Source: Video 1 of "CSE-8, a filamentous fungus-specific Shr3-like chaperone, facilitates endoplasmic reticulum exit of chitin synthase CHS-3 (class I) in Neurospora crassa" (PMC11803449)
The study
The authors study CSE-8, one of two N. crassa relatives of the yeast protein Chs7, which yeast needs to move a chitin synthase out of the endoplasmic reticulum. They tag proteins with fluorescent markers, image living hyphae, and study deletion mutants and drug treatments to ask what CSE-8 does in chitin synthase traffic.

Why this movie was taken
It is part of the basic description of where CSE-8 is found in living hyphae. The strain carries CSE-8 tagged with GFP at its own gene; no drug treatment is mentioned for this movie. Green is CSE-8-GFP. There is one panel and only a green channel is seen in the frames supplied. Imaging is by laser scanning confocal microscopy (60x objective, inverted agar method). The printed clock runs from 0 to 838 s over 100 frames, about 8.5 s apart if evenly spaced. Scale bar 10 µm.

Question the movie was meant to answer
Where is CSE-8-GFP located along a living hypha, and how does its distribution behave over time?

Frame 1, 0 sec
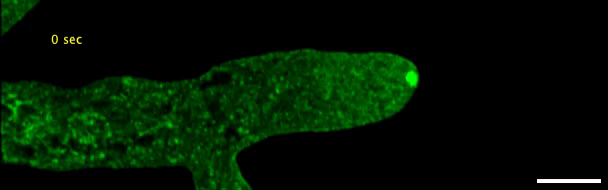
A Neurospora hypha grows only at its apex, where vesicles made further back are carried forward, gather in the Spitzenkörper, and fuse with the membrane to deliver wall-building enzymes. In N. crassa, earlier work placed all seven chitin synthases in the microvesicles of the Spitzenkörper core, and glucan synthase in the surrounding larger vesicles [PMC7389182]. Yeast Chs7 helps a chitin synthase fold and leave the ER, and both it and N. crassa's other relative, CSE-7, are reported to travel on beyond the ER [PMC7389182]. The movie asks whether CSE-8, tagged at its own gene, also does so.

At this moment CSE-8-GFP occupies both ends of that route. A compact body about 2 µm across, by far the brightest structure, sits against the apical membrane, where a Spitzenkörper belongs, so some CSE-8 probably rides with the vesicles. Behind it, the apical dome holds fine, diffuse signal. About 35 µm and more behind the apex, around and behind the side branch, CSE-8 marks puncta and irregular strands around dark gaps that may be nuclei or vacuoles. N. crassa's network of elongated cisternae, made of ER and tubular vacuoles, begins at about that distance [PMC7389182], so the strands probably belong to it. No continuous bright rim marks the plasma membrane, so CSE-8 does not visibly accumulate there.

The smooth, rounded tip with its single apical body suggests a polarized hypha ready to extend, but one frame cannot show growth. The body lies slightly to one side of the tip's axis, which may bias the growth direction.

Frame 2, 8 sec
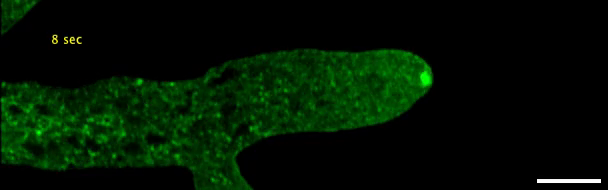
The hypha is extending, and CSE-8 travels with its growing point. The apex advances about 2 µm in 8 s (roughly 15 µm/min) while the base of the side branch stays put, so this is tip growth rather than drift of the whole cell. The CSE-8 body moves forward by the same distance and stays pressed against the apical membrane. A patch fixed in the older membrane or wall would have been left on the flank, so this strengthens the Spitzenkörper reading.

Vesicles probably keep arriving and fusing there as the body advances, but their turnover cannot be seen. The body also keeps its off-axis position with no clear turn of the tip, so that offset has not yet steered growth.

Behind the branch, CSE-8 puncta and the dark gaps have rearranged, as expected for endomembranes carried and remodelled in moving cytoplasm. Individual puncta cannot be matched across the interval, so their direction is unknown.

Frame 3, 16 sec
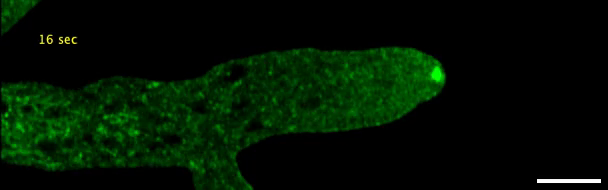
The hypha keeps elongating at the same pace, with the apex gaining about another 2 µm, and the CSE-8 body again goes with it. The body also shifts roughly half a micron sideways, and the most forward part of the dome lies close to it. A shallow shoulder now marks the flank on the opposite side, as though new wall is being added mainly around the body while that flank lags. This fits the Spitzenkörper acting as a vesicle supply centre that sets where the tip expands, so the offset I said had not steered growth may be starting to. One interval cannot separate a turn from ordinary wobble.

Near the branch, several dark, CSE-8-poor gaps appear to have moved tipward by about 2 µm or slightly more. If these matches are right, nuclei or vacuoles are probably being carried by forward bulk flow of cytoplasm, which fills the lengthening tip. The surrounding CSE-8 endomembranes rearrange too, but no stream linking them to the apical body is visible.

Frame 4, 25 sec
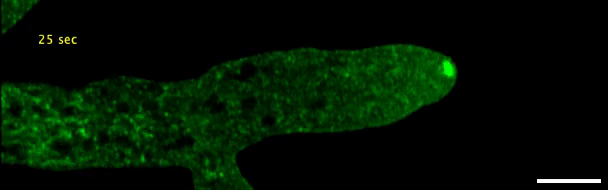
The apex is beginning to bend toward the side where the CSE-8 body sits. The hypha gains about another 1.8 µm, and the body keeps up while moving roughly 1 µm farther sideways in the same direction as before. It now lies obliquely along the apical membrane, and the foremost part of the dome has shifted with it. A second, larger displacement the same way makes random wobble less likely, though a lasting turn still needs more frames. The opposite flank's shoulder advances only about 0.6 µm and falls farther behind the apex. Vesicle delivery is probably concentrated around the body, while wall behind it expands less.

Several CSE-8-poor gaps near and ahead of the branch can be matched again, each moving tipward by about 1.5 to 2.5 µm. That strengthens the case for bulk cytoplasmic flow at about the pace of extension. Brighter CSE-8 puncta now occupy the branch base; they may have been carried in or come into focus.

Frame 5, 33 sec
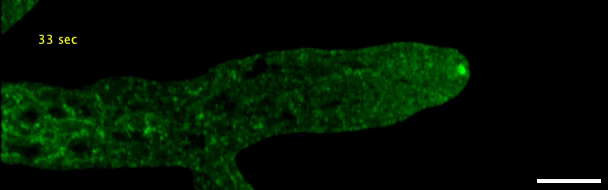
The hypha keeps extending, its apex gaining another 2 µm or so, but the sideways drift of the CSE-8 body has stopped. The body advances with the apex and slips back about 0.2 µm, too little to call a reversal. This weakens my suggestion of a developing turn; a brief wobble of the Spitzenkörper now seems at least as likely. The shoulder on the opposite flank has hardly moved, consistent with wall that has stiffened behind the expanding apex, and a slight corner now marks the flank nearer the body.

The body looks smaller and rounder, about 1.5 µm along its long axis instead of 2.5 µm, with fainter CSE-8 signal behind it. Its vesicle cluster may have compacted or lost cargo faster than it was resupplied, but a tilt or focus shift could look the same. Extension has not slowed with it.

Farther back, matched CSE-8-poor gaps again move tipward by roughly 2 to 3 µm, so bulk flow continues.

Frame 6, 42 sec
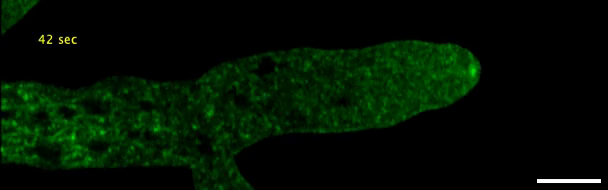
The tip keeps growing while its CSE-8 body changes form. The apex gains about another 1.7 µm and the body advances equally, but it is now a dimmer, thinner band lying along the apical membrane. The compact form at 33 s was therefore short-lived and does not establish lasting cargo loss. The vesicle cluster may be flattening against the membrane or briefly holding less CSE-8, though slight defocus could look similar. Sideways movement remains only about 0.2 µm, so no turn is developing.

In the rear of the hypha, the CSE-8-poor gaps mostly keep their rough arrangement while moving tipward by about 2 to 3 µm, whereas the CSE-8 strands and puncta between them change pattern. The gaps are probably nuclei or vacuoles carried by bulk flow, with more labile endomembranes reshaped around them. Strands border some gaps, but most lack a complete bright ring, so strong nuclear-envelope labelling is not evident.

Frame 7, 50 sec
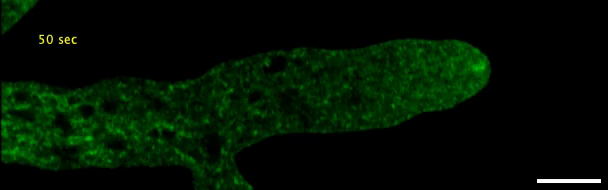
The hypha keeps extending, its apex gaining about 1.6 µm, while its CSE-8 body changes form again. The thin band along the membrane is now a broader, more diffuse patch about 1.8 µm behind the foremost point, against roughly 1.2 µm before. The body advanced only about 1 µm, its first clear lag, and shifted about 0.5 µm back toward the flank it had drifted to earlier. The flattening at 42 s was therefore also transient. The vesicle cluster is probably fluctuating as vesicles arrive and fuse, although focus or tilt could contribute. Extension barely changed.

In the trunk behind the branch, several CSE-8-poor gaps move tipward by about 3 µm, whereas gaps ahead of it or at its mouth move only 1.3 to 2.1 µm. Trunk cytoplasm may be supplying both the main tip and the branch, with slower flow near walls also contributing. One gap has become rounder and sharply bounded, about 2 µm across, which suits a nucleus or vacuole; still, no bright CSE-8 ring encloses it.

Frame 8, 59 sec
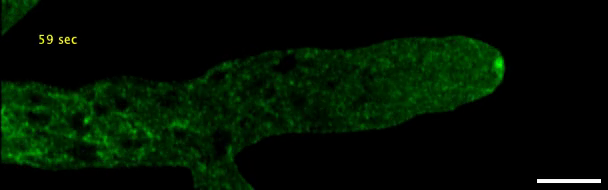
The hypha rebuilds a compact, bright CSE-8 body at its apex. While the apex gains about 2.1 µm, the body advances about 3 µm, closing its distance from the foremost membrane from about 1.9 to 0.9 µm. The lag at 50 s was therefore brief and never became detachment. The brightest part lies slightly toward the flank it favoured before, with a fainter extension along the apical membrane on the other side. Vesicles carrying CSE-8 have probably gathered again in the Spitzenkörper, though return to the focal plane could also restore brightness. Because extension has varied little through these changes, the CSE-8 signal in the body looks like a poor gauge of moment-to-moment growth rate.

Behind the branch, matched CSE-8-poor gaps move tipward by about 2 to 3 µm, while one at the branch mouth moves only about 1.3 µm, supporting uneven bulk flow there. The CSE-8 strands between the gaps change pattern, and no stream joins them to the apical body.

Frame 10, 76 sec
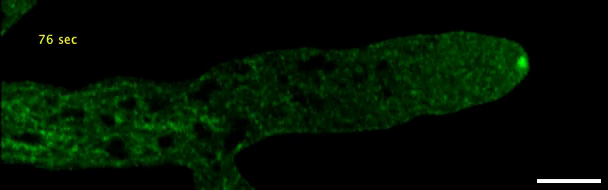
The hypha loosens and then rebuilds its apical CSE-8 body, as it did between 42 and 59 s, so this looks like recurrent Spitzenkörper remodelling rather than a single event. By 67 s the body had become a dim, diffuse patch about 1.5 µm behind the apex. It then advanced about 2.7 µm and is now compact and bright again. The two most diffuse states fall about 17 s apart, and apical fluorescence in N. crassa growing 12 µm/min is reported to oscillate every 17 ± 6 s [PMC12704382]. This may be the same pulsing, but one image every 8.5 s barely samples it.

The apex gained about 1.5 µm in the diffuse phase and 2.3 µm during regathering, echoing the previous cycle. This weakens my claim that the body is a poor gauge of growth rate: vesicle accumulation and extension may fluctuate together. The differences are small, and a tilt of the tip out of the focal plane could dim the body and shorten the apparent advance, although the wall and cytoplasm just behind the dome stay equally sharp.

Trunk gaps moved about 4.6 to 5.6 µm, one ahead of the branch about 3.8 µm, matching total extension, and one at the branch mouth about 2.2 µm. This supports trunk cytoplasm feeding both tip and branch. The now-sharper gaps still lack bright CSE-8 rings.

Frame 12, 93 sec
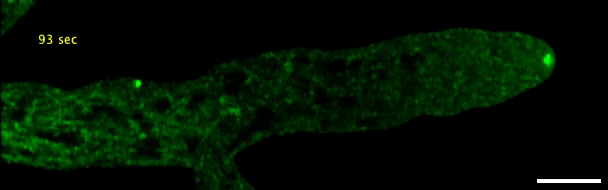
The hypha holds its CSE-8 body compact while extending about 4 µm in 17 s, and the body keeps pace roughly 1 µm behind the apex. It does not loosen midway, as the last two cycles would have predicted. The remodelling may be irregular, or frames 8.5 s apart may simply miss a dip that lasts only a few seconds. The tip gained about 2 µm in each half without a visible new gathering phase, so a link between body compaction and growth pulses remains unproven.

A second compact CSE-8 focus, about 1 µm wide, has appeared at the trunk's cortex, roughly 9 µm behind the branch on the opposite flank. It could be vesicles gathering at a future branch site, but it could also be an endomembrane aggregate carried there or brought into focus. The wall shows no new bulge, so branching cannot be claimed.

Trunk gaps advance about 5 µm. At the branch mouth, fine CSE-8 strands now curve from trunk into branch, supporting endomembrane continuity and perhaps flow into both tips.

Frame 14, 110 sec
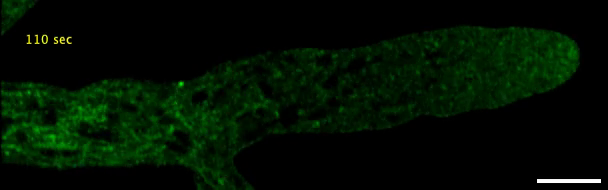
The hypha has almost completely dispersed its apical CSE-8 body while still growing. The body is already dimmer and looser at 101 s, and by 110 s only faint, diffuse CSE-8 remains behind the apical membrane, the weakest state so far. The apex still gains about 1.9 µm, then 1.8 µm, so extension continues with little CSE-8 gathered in this plane. That last gain is again on the short side: the apex gained about 1.5 to 1.8 µm in each step that ended with a weak body (42, 50, 67 and now 110 s), against about 2.1 µm on average otherwise. A modest link between gathering and extension is therefore possible. The body may have tilted out of the focal plane, although the wall and cytoplasm just behind the dome remain as sharp as in neighbouring frames.

The cortical CSE-8 focus is mobile, so my suggestion that it marks a future branch site now looks wrong. It shrinks somewhat and travels about 6.7 µm tipward, reaching the region opposite the branch. A nearby CSE-8-poor gap moves about 5.7 µm, so bulk flow could explain most of this; the small excess leaves room for motor-driven transport. It may be an endomembrane aggregate or vesicle cluster. Ahead of the branch, a matched gap moves about 3.6 µm, again matching extension.

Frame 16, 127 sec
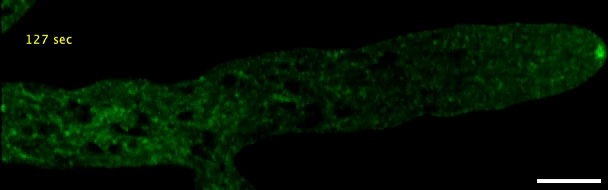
The hypha rebuilds its apical CSE-8 body from almost nothing within 8 s. By 118 s a compact body about 2 µm across lies roughly 1 µm behind the apical membrane, and by 127 s it is slightly brighter and has kept pace. Vesicles carrying CSE-8 could probably regather this fast, as the growth machinery evidently never stopped, but return to focus would look the same. The apex gains about 2.2 µm and then at least 2.0 µm as it reaches the limit of view. All three rebuilding steps (59, 76 and 118 s) gained about 2.3 µm, against about 1.6 µm on average in the steps that ended with a weak body. Gathering and apparent extension therefore vary together here. Genuine pulsed growth would do this, but so would a tip that tilts out of the plane and back, because each shortfall is repaid at once.

The cortical CSE-8 focus slows to about 0.9 µm by 118 s while a nearby gap moves 2.7 µm, which weakens my case for motor-driven transport. By 127 s it has faded, perhaps surviving as a faint punctum farther tipward. Slower flow beside the wall could explain the lag.

Bulk flow otherwise continues: trunk gaps move about 5 µm and one ahead of the branch about 3.7 µm, while trunk strands lose some of their lengthwise alignment.

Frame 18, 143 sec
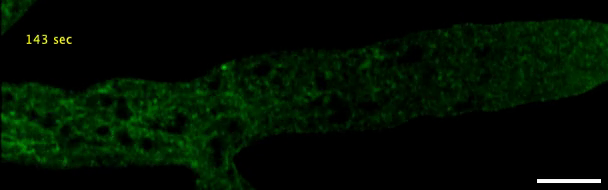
The hypha's growing point has left the imaged region, so the missing apical CSE-8 body is an effect of growth and not another dispersal. Extension evidently continues: where the hypha exits the field it widens from about 6.5 to 9 µm as more of the dome passes through, and CSE-8-poor gaps ahead of the branch still move tipward by about 3.8 to 4.7 µm. Whether CSE-8 gathering tracks growth rate cannot be tested while the apex is out of view.

The faint cortical punctum opposite the branch brightens into a compact focus by 135 s, after moving nearly 3 µm, then advances only about 0.8 µm. It may be the earlier focus, still a discrete body, slowed beside the wall; refocusing could explain its brightening. No bulge forms there.

Trunk gaps move about 5 to 6 µm. CSE-8 strands regain some lengthwise alignment at the trunk's rear, and others run along the wall into the branch beside an elongated gap, consistent with cytoplasm feeding both tips.

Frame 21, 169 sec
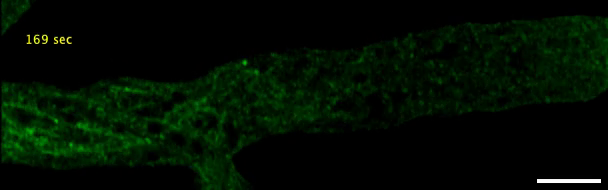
The hypha is reorganising the CSE-8 endomembranes in its trunk into long, roughly parallel strands. They were short and patchy at 143 s; from 152 s they lengthen, and by 169 s several run obliquely or lengthwise for many microns between elongated CSE-8-poor gaps. These are probably ER or related tubules drawn out by flow or lined up along microtubules, although already aligned material may also be arriving from farther back. One punctum on an oblique strand seems to advance about 3 µm in the last interval, close to the gaps' pace, so the strand may be riding with the cytoplasm.

Trunk gaps move about 8 µm in all and those ahead of the branch about 5.5 µm. Together with a brighter, striated branch base, this again fits trunk cytoplasm supplying both tips.

The cortical CSE-8 focus persists but moves unevenly, about 1, 2.3 and then under 0.5 µm. Intermittent tethering or drag near the wall could explain this better than uniformly slow flow. The main apex remains out of view.

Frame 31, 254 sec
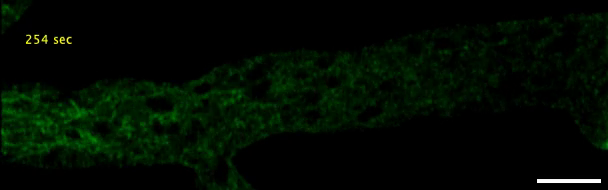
The hypha is starting a new branch near its leading end, on the same flank as the older one. A low swelling at the limit of view by 186 s becomes a rounded bud by 211 s and projects about 6 µm by 254 s. It grows at 5 to 6 µm/min or faster, since its tip soon reaches the limit of view; the main tip grew at about 14. While the swelling is low, its CSE-8 is no brighter than the puncta elsewhere in the hypha. By 211 s CSE-8 is concentrated at the bud's tip, brightens further, and forms a compact spot at its edge from 228 s. In this plane the wall therefore bulges first and CSE-8 gathers within about 25 s, so a new Spitzenkörper is probably assembling there; an earlier gathering out of focus cannot be excluded. The main apex passed here only a minute or so earlier, so this could be a lateral branch or apical splitting.

The old cortical focus moves about 8 µm tipward by 211 s, then is lost without forming a bulge, so it was mobile cargo and not a branch site.

The trunk's parallel strands break into a meshwork by 186 s and realign by 228 s, making the ordering I described at 169 s a fluctuation.

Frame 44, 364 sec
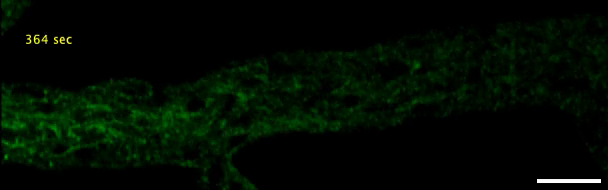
The new branch elongates out of view while the trunk behind it takes on its most ordered pattern so far. Between 254 and 287 s the branch's near flank lengthens to the limit of view and its compact CSE-8 spot disappears there. The spot has probably travelled out with the growing branch tip, though dispersal cannot be excluded.

In the trunk, lengthwise CSE-8 strands dominate most of the interval and are most parallel around 279 to 296 s. Cytoplasm meanwhile drifts tipward faster than while the main tip was in view: about 3.7 µm per 8.5 s in the trunk against 2.5 µm, and about 2.5 µm ahead of the older branch against 1.9 µm. Feeding the new branch as well as the older tips could require this. Faster flow may also help draw the endomembranes out, though microtubules could align them too.

Ahead of the older branch, CSE-8 gains longer strands, clearest at 347 s and along the near wall at 364 s, whereas the region nearest the new branch stays dim and granular. ER or related membranes may be filling in as the apex recedes, or flow may be carrying them forward; uneven focus could contribute to the gradient.

Some strands curve round gaps: one gap near the older branch has a bright partial border at 254 to 262 s, and a loop about 4 µm across surrounds a dim centre at 330 s. Neither persists clearly enough to establish nuclear-envelope labelling.

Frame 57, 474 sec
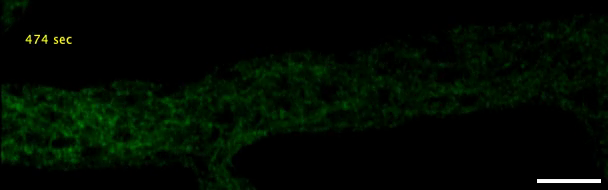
The hypha keeps remodelling its CSE-8 endomembranes inside a wall that no longer changes shape: neither the trunk nor the older branch's base widens, and no new bud forms, as expected when expansion is confined to tips, here all out of view. In the trunk, the lengthwise strands of 364 s give way to a more tangled network by 423 s, partly realign at 440 s, and form an open meshwork around CSE-8-poor gaps by 474 s. ER or related membranes are probably being stretched and reconnected as cytoplasm moves past organelles.

That movement continues: cytoplasm drifts tipward by about 3 µm per 8.5 s in the trunk and 2.5 µm ahead of the older branch. The unseen tips are therefore probably still extending, and the difference suggests that part of the trunk's flow turns into the older branch.

Ahead of the older branch, the long near-wall strand is already patchier by 381 s, so that strand was transient, although other strands there remain more lengthwise than before 300 s. CSE-8 stays dimmer toward the new branch, so lasting filling-in is not evident.

Parallel strands enter the older branch most clearly at 423 s, supporting endomembrane continuity. A sharp trunk gap about 3.5 µm long at 474 s still lacks a bright CSE-8 ring.

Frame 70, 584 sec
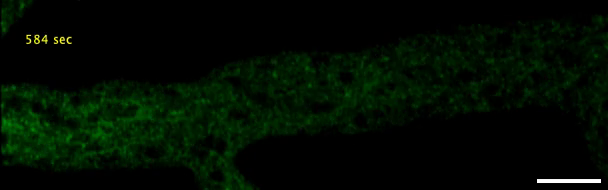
The hypha keeps its CSE-8 endomembranes in constant rearrangement behind the departed tips, while the trunk and older branch base hold their shape. Wavy strands at 491 s give way by 508 s to bright strands that surround a gap about 4 µm across at the trunk's rear and taper together tipward. This suggests ER or related membranes drawn around an organelle as cytoplasm passes. The arrangement is gone by 525 s, fine lengthwise strands return at 550 s, and rounded loops about 2 to 3 µm across appear just behind the branch at 567 s. These loops could be membrane around nuclei or vacuoles, but they do not persist to 584 s, so stable envelope labelling remains unsupported.

By 584 s CSE-8 forms a finer, more even network with small rounded gaps, including some at the branch mouth, where organelles are probably entering. CSE-8 also looks brighter toward the new branch, but the neighbouring hypha brightens too, so focus may explain it. No new apical body or bud appears.

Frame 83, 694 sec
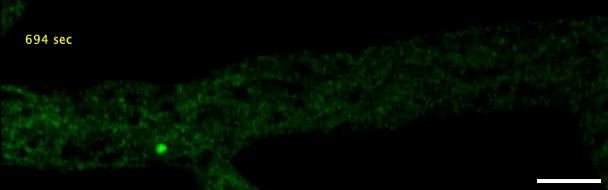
The trunk now carries a bright, compact CSE-8 body tipward, showing that discrete packets of CSE-8 travel through older cytoplasm as well as gather at the apex. A first focus appears at the rear limit of view at 592 s, lies about 6 µm farther on at 601 s and is gone by 609 s. The body at 643 s lies about 4 µm farther back, so it is probably a second one. It advances every 8.5 s by about 4.7, 4.5, 1.3, 2.8, 3.3 and 5.6 µm, dimming during the slow steps, perhaps through partial defocus. It ends about 1.5 µm across, inside the near wall just behind the older branch.

The trunk's other CSE-8 structures drift about 3 to 4.4 µm per 8.5 s over the same time. Both the body and the cytoplasm cover about 22 µm, so bulk flow alone could carry this packet, with drag, brief tethering or changing depth making its pace uneven. Motors are not excluded but are not needed on average. It may be a vesicle cluster or endomembrane aggregate; no bulge or septum-like band accompanies it.

Around it, lengthwise strands at 618 to 643 s return to a granular meshwork, continuing the earlier fluctuation.

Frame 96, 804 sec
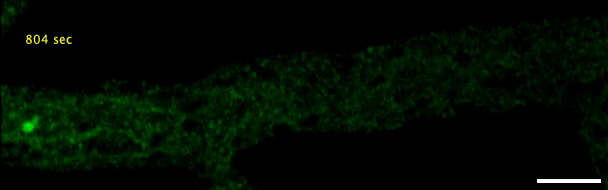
The trunk's CSE-8 packet turns into the older branch, showing that such cargo can be delivered to a branch rather than only to the leading tip. It advances about 7 µm by 711 s to the branch mouth, and by 719 s it lies inside the branch base, about 2 µm off its former line. It is gone from there by 728 s, when a faint spot about 4 µm farther along the branch, at the limit of view, may be the same body leaving.

Another bright packet enters from the rear limit of view at 796 s, the third since 592 s, so these bodies look like recurrent cargo of older cytoplasm. At 804 s it lies over 25 µm behind the branch, is about 2 µm across and has a short forward projection, which could be a tubule or a second cluster.

Trunk cytoplasm drifts tipward by about 4 µm per 8.5 s throughout, similar to the packets' pace, while an elongated CSE-8-poor gap along the opposite wall moves more slowly, about 5 µm per 17 s through 728 s. Flow slowed beside the wall would explain the difference, and the packets need no motors to keep up with mid-trunk flow.

Other trunk strands turn into a network by 787 s and partly realign by 804 s, continuing the fluctuation.

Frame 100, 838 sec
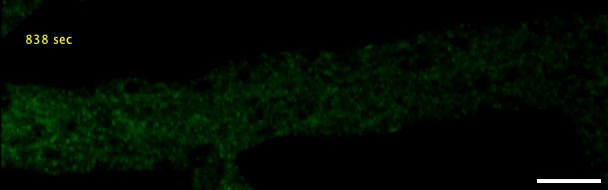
The trunk carries its newest CSE-8 packet rapidly tipward, about 4 and then 5 µm in successive 8 s intervals. By 813 s the forward projection resolves into a smaller companion focus about 2 µm ahead, making a second cluster more likely than a simple tubule; by 821 s only a faint extension remains. The surrounding CSE-8 pattern drifts about 4.4 to 4.7 µm per interval, and nearby CSE-8-poor gaps, tentatively matched, advance similarly, so streaming can explain nearly all of the packet's speed, without excluding motors.

The packet is gone by 830 s, too far behind the branch to have entered it at this pace. The gaps blur at the same time, so it probably left the focal plane, although dispersal is possible.

By 838 s the strands form a granular network with small gaps. Across the movie, CSE-8 occupies changing, probably ER-related endomembranes, mobile packets and a dynamic apical body consistent with the Spitzenkörper. This supports travel beyond the ER, but shows neither its cargo nor whether the packets feed the tip.

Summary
A Neurospora hypha elongates by delivering membrane and wall-building enzymes to its apex, while cytoplasm moves forward to fill the new length. From 0 to 127 s this hypha extended about 14 µm/min. CSE-8 formed an apical body, consistent with the Spitzenkörper, that advanced with the tip but repeatedly flattened or dimmed (42–50, 67, 110 s) and became compact again (59, 76, 118 s). Extension continued throughout, slightly less in steps that ended with a weak body, and an early sideways drift of the body produced no lasting turn.

The main apex left view by 143 s. A new branch bulged near the leading end by 186 s, gathered CSE-8 at its tip by 211 s and a compact spot at its edge from 228 s, then grew out of view by about 287 s.

Behind the tips, CSE-8 strands and puncta, probably ER or related membranes, lay around organelle-like gaps. Trunk strands grew more aligned, most so at 254–364 s, then returned to a looser meshwork, with shorter fluctuations throughout. Cytoplasm flowed tipward all along, in the trunk at about 2.5 µm per 8.5 s early and mostly 3 to 4 µm after the new branch began. Bright CSE-8 packets also travelled tipward at 93–211, 592–601, 643–719 and 796–821 s, and one turned into the older branch at 719 s. Signal fell most in the first three minutes, in the neighbouring hypha too, probably partly from bleaching.

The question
The movie answers this partly. CSE-8 occupies changing internal strands and puncta behind the tip, mobile packets, and an apical body in the Spitzenkörper's position. It shows no continuous accumulation at the plasma membrane and no persistent nuclear-envelope ring. Frames at 0–33, 59, 76 and 118–127 s show the apical body best; 42 and 110 s show its weak states; 169, 287 and 474 s show the strands; 93–110, 643–719 and 796–821 s show the packets.

The changing distribution along the hypha is clear. The compartments' identities are not, because no ER, Spitzenkörper or chitin synthase marker is present, and focus may affect brightness. The strands begin at about the distance where N. crassa's cisternal network of ER and tubular vacuoles is reported to start, 30–40 µm behind the apex, and the related CSE-7 is known from that network and from the Spitzenkörper core [PMC7389182]. In the study's two-colour movie, CSE-8 behind the tip largely overlaps CSE-7, while the apical body is bright in CSE-8 and nearly empty of CSE-7. The present movie cannot show whether CSE-8 carries chitin synthase.

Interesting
The apex kept growing when its CSE-8 body nearly vanished at 110 s. Steps ending in a weak body gained about 1.6 µm, against about 2.1 µm otherwise and 2.3 µm as the body rebuilt. Pulsed growth is one explanation; a tip tilting out of focus is another, though the hypha just behind stayed sharp. Apical fluorescence in N. crassa is reported to oscillate about every 17 s [PMC12704382], which frames 8.5 s apart barely sample. I am sure growth continued, but not that the body dispersed. Z-stacks every second or two with FM4-64 and a tagged chitin synthase would show whether the whole Spitzenkörper pulses or only CSE-8 leaves.

Discrete packets travelled through old cytoplasm. From 643 to 694 s one covered the same 22 µm as the surrounding cytoplasm, so bulk flow probably carries them, and one entered a branch. They could be vesicle clusters or endomembrane aggregates. Their movement is well supported; identity and any role for motors are open. Two-colour tracking with ER, vesicle and nuclear markers, plus microtubule or actin inhibitors, would help.

The new branch swelled by 186 s, when its CSE-8 was no brighter than ordinary puncta, and concentrated CSE-8 at its tip by 211 s. A Spitzenkörper may assemble after bulging starts. I am fairly sure of this order in the imaged plane but not beyond it, since the site lay at the field's edge. Centred imaging of many branches with a polarity marker would settle it.

